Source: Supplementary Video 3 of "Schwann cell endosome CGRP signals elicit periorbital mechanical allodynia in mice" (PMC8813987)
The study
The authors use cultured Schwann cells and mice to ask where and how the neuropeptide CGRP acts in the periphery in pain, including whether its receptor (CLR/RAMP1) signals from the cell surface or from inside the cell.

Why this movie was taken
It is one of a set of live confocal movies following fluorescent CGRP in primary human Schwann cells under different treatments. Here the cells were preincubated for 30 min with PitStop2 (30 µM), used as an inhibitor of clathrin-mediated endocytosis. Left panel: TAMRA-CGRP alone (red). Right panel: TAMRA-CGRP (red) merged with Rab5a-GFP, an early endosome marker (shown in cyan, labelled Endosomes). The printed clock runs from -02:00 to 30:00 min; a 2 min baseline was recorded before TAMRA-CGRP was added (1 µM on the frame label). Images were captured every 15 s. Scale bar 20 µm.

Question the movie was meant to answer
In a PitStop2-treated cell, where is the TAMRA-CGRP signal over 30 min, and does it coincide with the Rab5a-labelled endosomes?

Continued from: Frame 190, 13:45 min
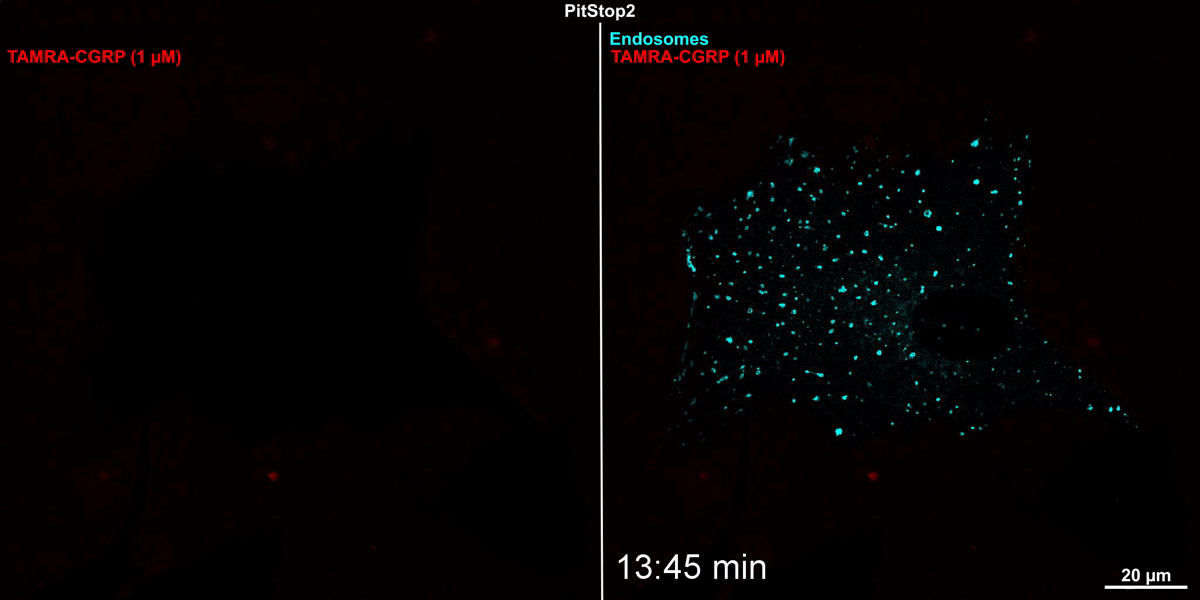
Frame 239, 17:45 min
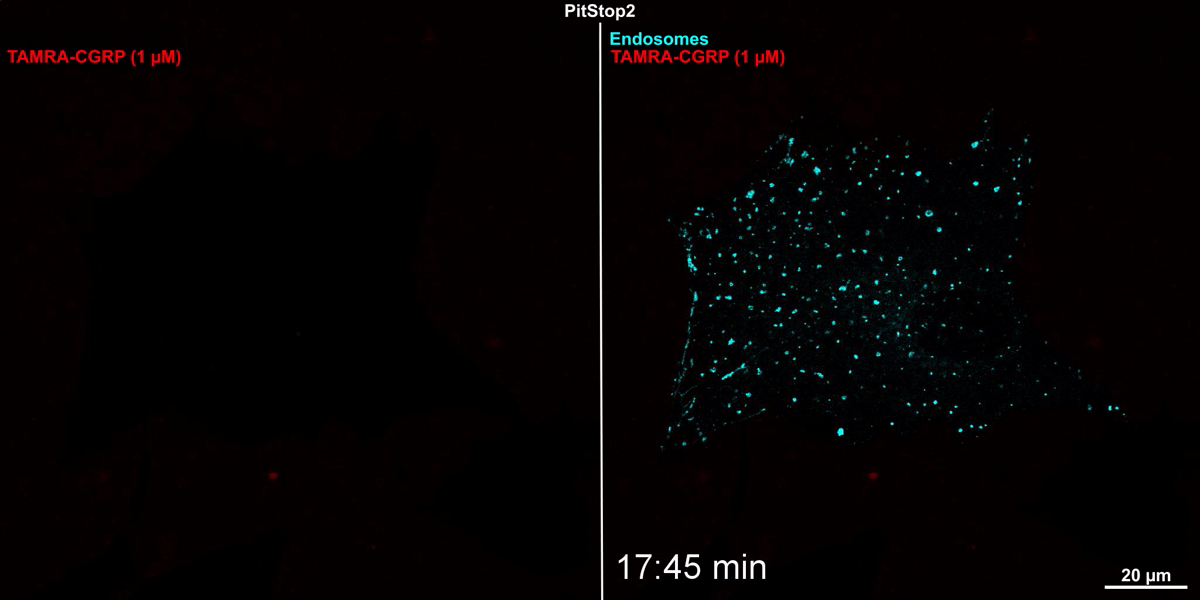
The Schwann cell still shows no convincing TAMRA-CGRP in its Rab5a endosomes, about 16 minutes after full exposure. The endosomes stay numerous and mostly in place, including the large ring, while the occasional isolated peptide speck is no more often on an endosome than chance would give. The vehicle-treated companion cell by now holds about eighty puncta, most on Rab5a endosomes.

The optical section is settling onto the cell's underside: the nuclear void stays clear until about 14:15, then fades, as Rab5a-lined threads emerge along the thin margin farthest from the nucleus. These threads probably trace membrane folds or rows of small endosomes at the basal edge, though some new tubulation is possible. Some short streaks near that margin persist for minutes, which fits tubules or aligned endosomes and argues against fast transport.

The bath stays almost flat at its low level. Its fall was complete before the focus moved, so focus does not account for the lost peptide and washout remains the better explanation. The missing uptake still fits PitStop2, but the view now says little about the upper membrane and perinuclear endosomes.

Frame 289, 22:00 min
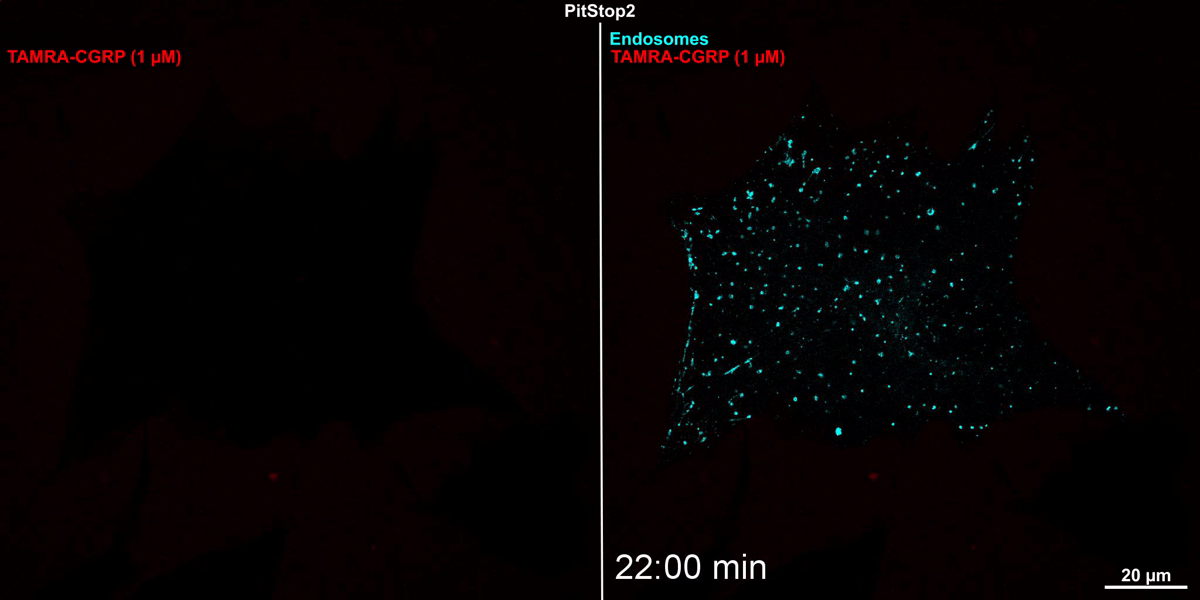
The Schwann cell still excludes TAMRA-CGRP and shows none in its Rab5a endosomes about 20 minutes after full exposure. Its silhouette and those of its neighbours gradually reappear as peptide signal rises weakly around them, while the interior, including the large ring, stays dark. The plasma membrane is therefore probably still an intact barrier.

The recovery is small, to about 6% of the earlier peak, so most free peptide is still gone. The Dyngo4a-treated companion cell also regains weak bath signal from about 19:00 with its nucleus in steady focus, so residual peptide mixing back or coming off surfaces is a plausible cause. The focal plane here is still settling, as the nuclear void fills in further, so peptide coating the exposed glass could contribute. The adsorbed spots fade, perhaps through bleaching or the focus change.

Near the thin margin, one Rab5a streak breaks into beads by about 19:15, then becomes a straight thread of roughly 6-7 µm by 22:00. This is probably a tubule re-forming or endosomes realigning on a track, so local endosome remodelling continues under PitStop2 without visible ligand cargo. Most other endosomes barely move.

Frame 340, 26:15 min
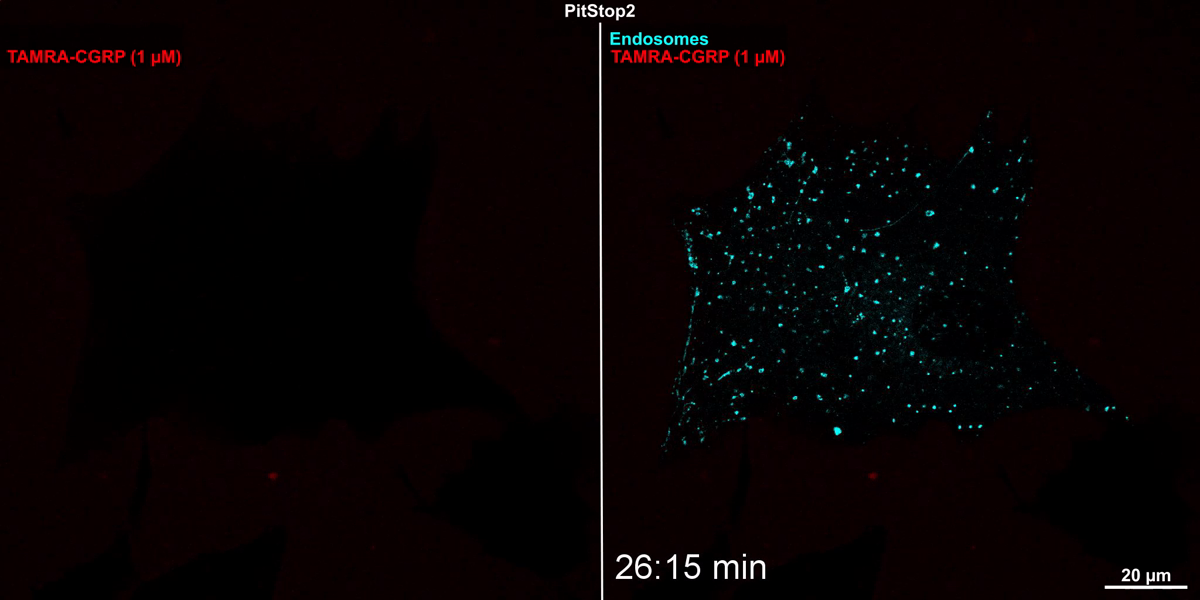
The Schwann cell still shows no TAMRA-CGRP inside, about 25 minutes after full exposure. Its silhouette sharpens as the surrounding peptide signal edges up, while its cytoplasm and Rab5a endosomes, including the large ring, remain free of visible peptide. Continued exclusion fits a PitStop2 block, although the weak bath signal and absence of a receptor-bound rim still leave low binding in this cell possible.

The nuclear void partly reopens from about 22:45, bordered by small Rab5a spots, so the focal plane is probably rising slightly back into the cell. The bath creeps up both while the plane was settling and now that it rises, and stays below a tenth of its peak, so its level does not follow focus. Real loss of free peptide, probably by washout, with a small residue returning, remains the better reading.

A faint Rab5a-lined thread inside the upper process joins other segments by about 24:45 into a curved line roughly 30 µm long, passing near the large ring, and it persists. It could be an unusually long tubule, but its length and the refocusing make a membrane fold likelier.

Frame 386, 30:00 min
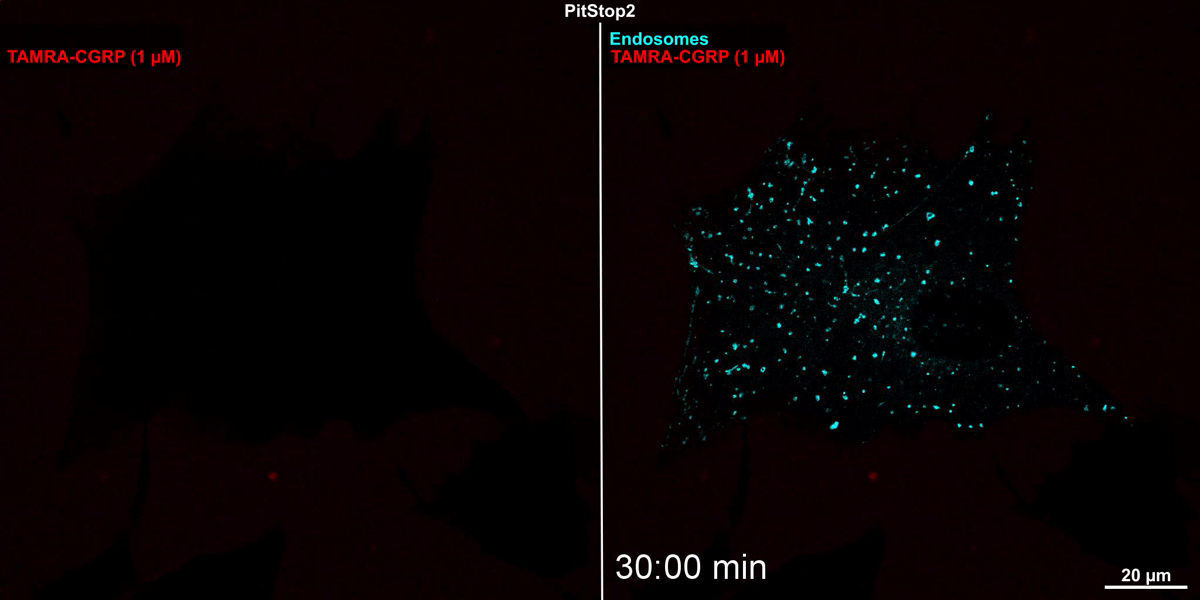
The Schwann cell ends the recording with TAMRA-CGRP still outside it, nearly 29 minutes after full exposure. The weak remaining peptide surrounds the dark cell body, and no Rab5a endosome, including the large ring, coincides with it. Slight peptide haze over the thin upper lamella fits medium sharing the optical section.

The nuclear void stays shallow until about 29:15, then opens sharply by 30:00 as perinuclear Rab5a spots brighten and the threads along the far thin margin fade. The focal plane has probably risen, which supports a basal position for those threads. It also brings the perinuclear endosomes back into view, easing the limitation I noted at 17:45, and they too lack visible peptide. The line near the large ring persists but looks straighter, so fold or tubule remains open.

The vehicle-treated companion cell ends with nearly ninety peptide puncta, almost nine in ten on Rab5a endosomes, so the empty but persistent endosomes here support blocked uptake. They do not prove a clathrin requirement: in HeLa cells PitStop2 also blocks clathrin-independent entry (PMC3448704), and one cell per condition cannot rule out low receptor binding in this one.

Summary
CGRP binds CLR/RAMP1 at the Schwann cell surface. In other cells, activated receptor and ligand enter through clathrin-coated pits and reach Rab5a-positive early endosomes. Here, hundreds of these endosomes were present at -02:00, after PitStop2 preincubation. TAMRA-CGRP arrived by 00:30, was near even around the cell by about 01:15 and peaked near 02:15. The cell excluded it, keeping a dark interior, so the plasma membrane stayed an intact barrier. Peptide in the medium dimmed slowly, fell steeply from about 08:30, levelled off near 13:45 at about 3% of its peak and crept back to under a tenth by 30:00. Focus does not explain the fall, because the nuclear outline stayed clear until about 14:15; companion cells lose their bath over similar minutes, so washout is likely. Early endosomes persisted with small displacements, and a probable tubule extended twice from one site, near 02:15 and from 08:30 to about 12:15. No endosome visibly gained peptide.

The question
In this cell, detectable TAMRA-CGRP stayed outside and did not coincide with Rab5a endosomes. The frames at 01:15 and 09:45 show exclusion best, because bright medium outlines a dark cell full of endosomes. The frame at 13:45 tests retention best, because the glare is gone and the nucleus is in focus; 22:00 is weaker because focus lay near the basal surface. Faint specks inside the cell include ones that predate ligand, patches at the upper margin are probably coated debris, and haze over the thin lamella is probably medium in the section. In the vehicle-treated companion, puncta appear from about 05:30 and approach ninety by 30:00, most on Rab5a endosomes, whereas the same search finds none to a few here, no more often on endosomes than chance. The movie answers location and overlap clearly, within detection limits and one focal plane. With the vehicle cell it supports inhibition, but one cell per condition cannot exclude low receptor binding here, and PitStop2 also blocks clathrin-independent entry in HeLa cells (PMC3448704).

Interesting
1. Endosome membranes remodel without visible cargo. A streak of 4-5 µm came and went near 02:15, and a beaded thread of 8-10 µm grew from almost the same place after 08:30 and broke up by about 12:30, perhaps a recycling tubule that divided or retracted. I am moderately confident; aligned vesicles are possible. Fast volumetric imaging with SNX1 or Rab4 and a microtubule marker would distinguish these.

2. Early endosomes move less than in the vehicle companion: about 0.3 against 0.9 µm net in three minutes, a gap of similar proportion in single steps before ligand. The difference is fairly certain for these two cells; its cause is not. PitStop2, tethering, Rab5a overexpression or cell-to-cell variation could contribute. Tracking endosomes in many treated and vehicle cells, with endogenously tagged Rab5a, would test this.

3. No peptide rim appears on the cell, even after the medium dims. Blocked entry might be expected to leave receptors occupied at the surface, so receptor density may be low, bound ligand may be lost during the probable washout, or the layer may be too faint to resolve. The absence is clear, the meaning uncertain. TIRF imaging of bound TAMRA-CGRP, with CLR/RAMP1 surface labelling and excess unlabelled CGRP, would help.

